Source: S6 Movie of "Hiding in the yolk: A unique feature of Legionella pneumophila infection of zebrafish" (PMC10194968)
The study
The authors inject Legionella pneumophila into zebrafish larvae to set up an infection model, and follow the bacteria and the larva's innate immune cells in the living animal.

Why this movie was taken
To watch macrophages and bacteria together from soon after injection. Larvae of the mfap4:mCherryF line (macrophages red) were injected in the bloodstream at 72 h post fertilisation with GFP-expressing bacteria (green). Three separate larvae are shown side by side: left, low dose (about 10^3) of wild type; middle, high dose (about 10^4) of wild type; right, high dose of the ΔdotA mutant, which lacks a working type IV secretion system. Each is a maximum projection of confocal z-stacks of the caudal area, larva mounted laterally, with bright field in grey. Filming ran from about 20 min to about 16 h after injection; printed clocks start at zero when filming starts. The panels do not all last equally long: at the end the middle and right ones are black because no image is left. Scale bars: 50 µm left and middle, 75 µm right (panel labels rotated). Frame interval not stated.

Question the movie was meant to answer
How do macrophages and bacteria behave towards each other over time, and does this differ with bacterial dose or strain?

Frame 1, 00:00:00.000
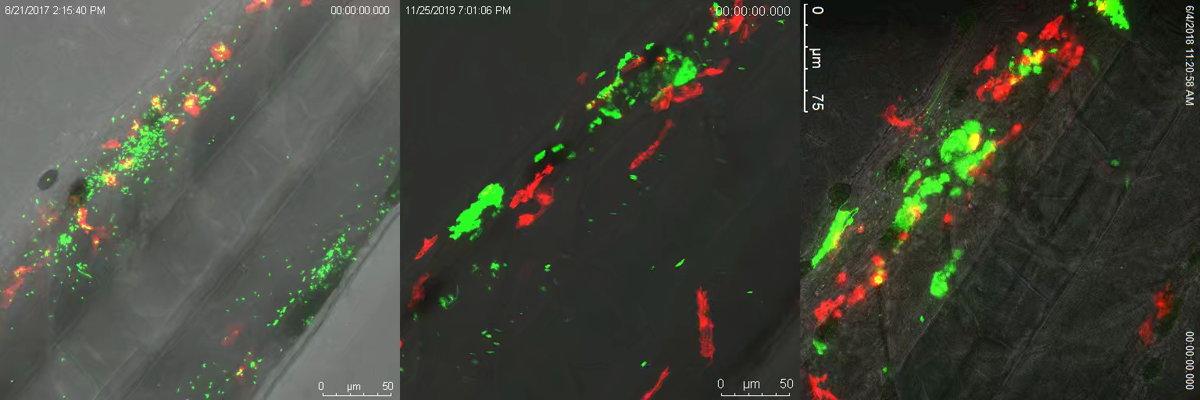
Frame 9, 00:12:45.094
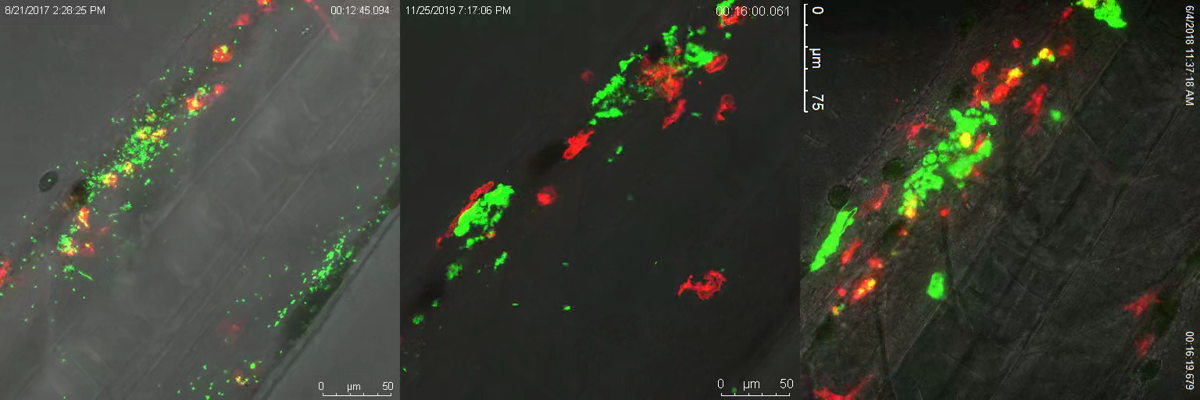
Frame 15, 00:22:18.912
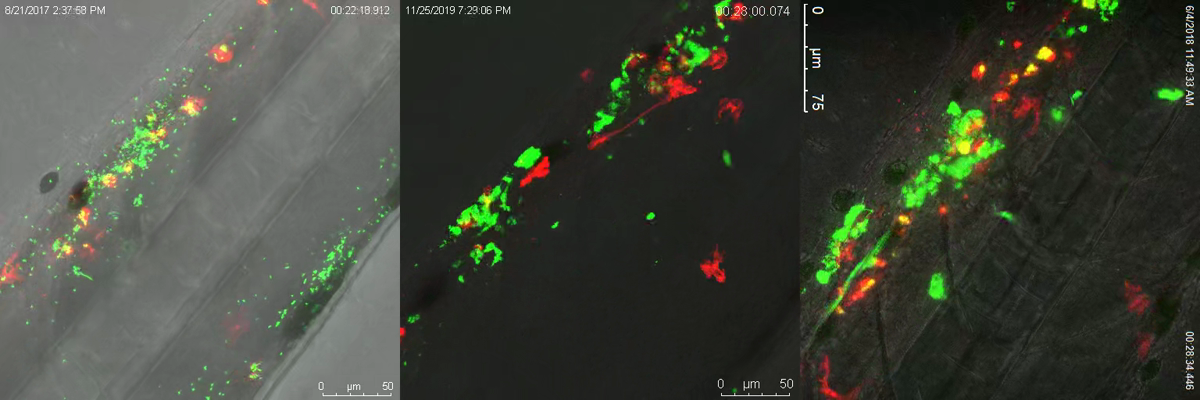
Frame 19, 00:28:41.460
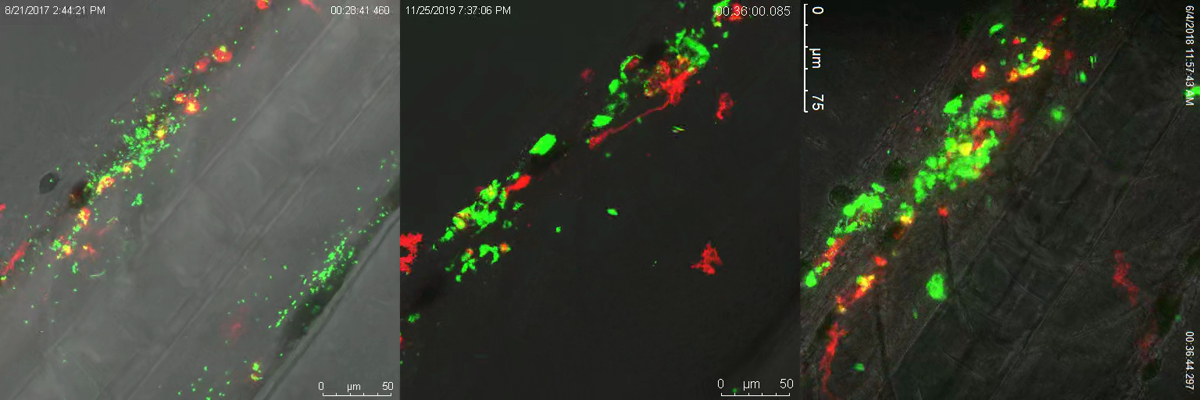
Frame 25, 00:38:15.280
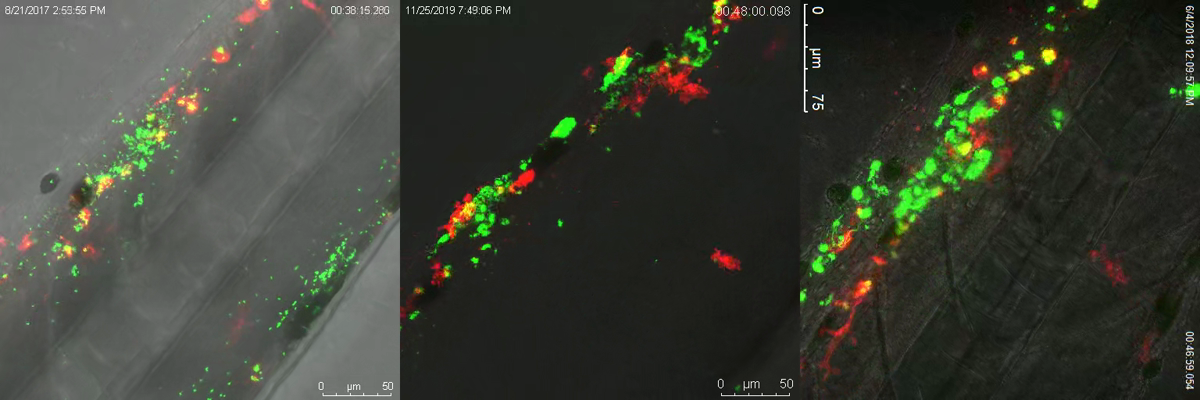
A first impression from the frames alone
At similar nominal dose, macrophage signal falls with persistent wild-type masses but dips and recovers with ΔdotA. Seen: the wild-type larva keeps bright masses to its last image (about 14.5 h) while macrophage signal falls to about a third. In the ΔdotA larva GFP almost disappears, and macrophage signal falls to about a fifth by 9 h and then rebounds to many discrete cells. Known: ΔdotA cannot deliver Dot/Icm effectors. Inference: secretion may decide both bacterial persistence and whether the macrophage pool can recover. The early ΔdotA dip shows that heavy load alone also removes or hides macrophage signal; the recovery is what differs.

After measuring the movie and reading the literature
Macrophage signal rebounds in larvae that clear Legionella
In both filmed fish larvae that cleared Legionella, macrophage signal in the tail fell and then rose steeply from about 8 to 10 hours with cells free of visible bacteria, while in the one larva whose bacterial clumps persisted no such rise was seen within 14.5 hours.

The observation is real, in one larva per group. In the high-dose wild type, bacterial masses persist (GFP area 50% of start at 14 h) while macrophage area declines to 47%, or 36% for bacteria-free red; cell-like peaks fall only to 77%. In the ΔdotA larva GFP nearly vanishes, macrophage area falls to 18% at 9 h and returns to 68%. Drift and background do not explain the rebound. The early fall is partly rounding and dimming, since peaks only halve.

The panel left out of the comparison changes the meaning. The low-dose wild type, with working secretion, also loses bright macrophage area (to 45%) and then more than doubles it, although its peak count never falls. The upturn comes at 7.9 h there and 9.6 h with ΔdotA; the high-dose wild type has none. So 2 of 2 clearing larvae rebound and 0 of 1 non-clearing. Secretion is not a general barrier to recovery; at high dose it may act by preventing clearance.

A test of movement supports a change in the cells. Successive red images become less alike late in both clearing larvae (0.80 to 0.54, 0.87 to 0.52), not in the high-dose wild type (0.82 to 0.87). Still macrophages are mostly green early in clearing larvae and almost never later; in the high-dose wild type the green share rises to 0.58. Some results go the other way: with ΔdotA, still signal rises more than moving signal, crowding blurs that distinction, and the upper zone where cells seem to enter shows no sustained rise. Whether late cells are newcomers or old cells that digested their cargo is untested; tripled peaks at low dose favour newcomers.

The paper already reports the frame of this: persistence and macrophage loss at high dose, ΔdotA clearance by 10 h, recruitment at low dose. Its counts jump from 0 to 24 h, so a ΔdotA dip within that gap is missed. High-dose counts are back near control at 72 h, so any failure is a delay. Starting bacterial counts were similar in the two high-dose groups.

E. coli in the same tissue gave an early macrophage drop and later excess, and Salmonella a secretion-dependent loss. What remains new is the hour-scale timing and the missing upturn in one larva: a modest hypothesis that photoconversion, with an uninfected filmed control, would settle.

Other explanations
(1) The same cells digest their cargo, regain shape, brightness and movement: for, the dip is partly dimming, peaks only halve in ΔdotA and do not fall in LD; against, LD peaks rise to almost three times the start, which needs extra cells. About 30% for ΔdotA, 10% for LD.
(2) Artefact of display, focus or bleaching: against, a check and distinct moving cells. Below 5% for the rebound.
(3) Persistent load rather than secretion itself: LD WT clears and rises, HD WT does neither. Starting GFP area was 1.7 times higher in ΔdotA than HD WT, and plating gave similar starting counts in the groups (S1 Fig), so starting dose alone is unlikely; persistence as mediator is open. About 35%.
(4) HD WT larva moribund or poorly perfused: macrophages still roam at 12-14 h, but blood flow was not measured. About 20%.
(5) Filming, mounting or time of day drives the late influx: no filmed uninfected control; start times differ (14:15, 19:01, 11:20). About 15%.
(6) Chance among three larvae: cannot be excluded for timing; panels are called representative of 12-16 larvae.
Rivals overlap, so shares do not add to one.

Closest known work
NEAREST: PMC5105072 (opened): harmless E. coli in the blood of 2 dpf larvae. Loaded macrophages lose reporter signal and die; mfap4+ cells in the tail drop first (36 against 54 in controls), then expand (160 against 53). Same: early dip under a load of non-virulent bacteria, later excess, same tissue. What is left as new: hour-scale timing (8-10 h) in Legionella, and a side-by-side HD WT larva without the upturn.
PMC3764221 (opened): Shigella; macrophage counts fall at sublethal and lethal dose; T3SS-negative bacteria are degraded in macrophages. Differs: counts at 4 and 24 h only.
PMC12830592 (opened): Salmonella; loss at 3-6 h needs the T3SS, early myelopoiesis does not. Differs in route and time scale.
PMC4596833 (abstract only): mfap4 reporter stable in infection, against promoter shutdown.
PMC6020294 (abstract only): Shigella emergency granulopoiesis.

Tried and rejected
Drift, focus or gain as cause of the rebound: rejected. Unequal magnification: rejected. ΔdotA-specific pattern: rejected, LD WT does it too. Higher starting load in HD WT: not supported. S7 as a replicate of the macrophage course: it is not one. Front of arriving cells along the tissue: not shown. 'A moving cohort makes up the ΔdotA rise': withdrawn, static signal rises more, and the time-shuffle test shows that static area is confounded by crowding. A real dip in LD cell number: not shown (peaks).

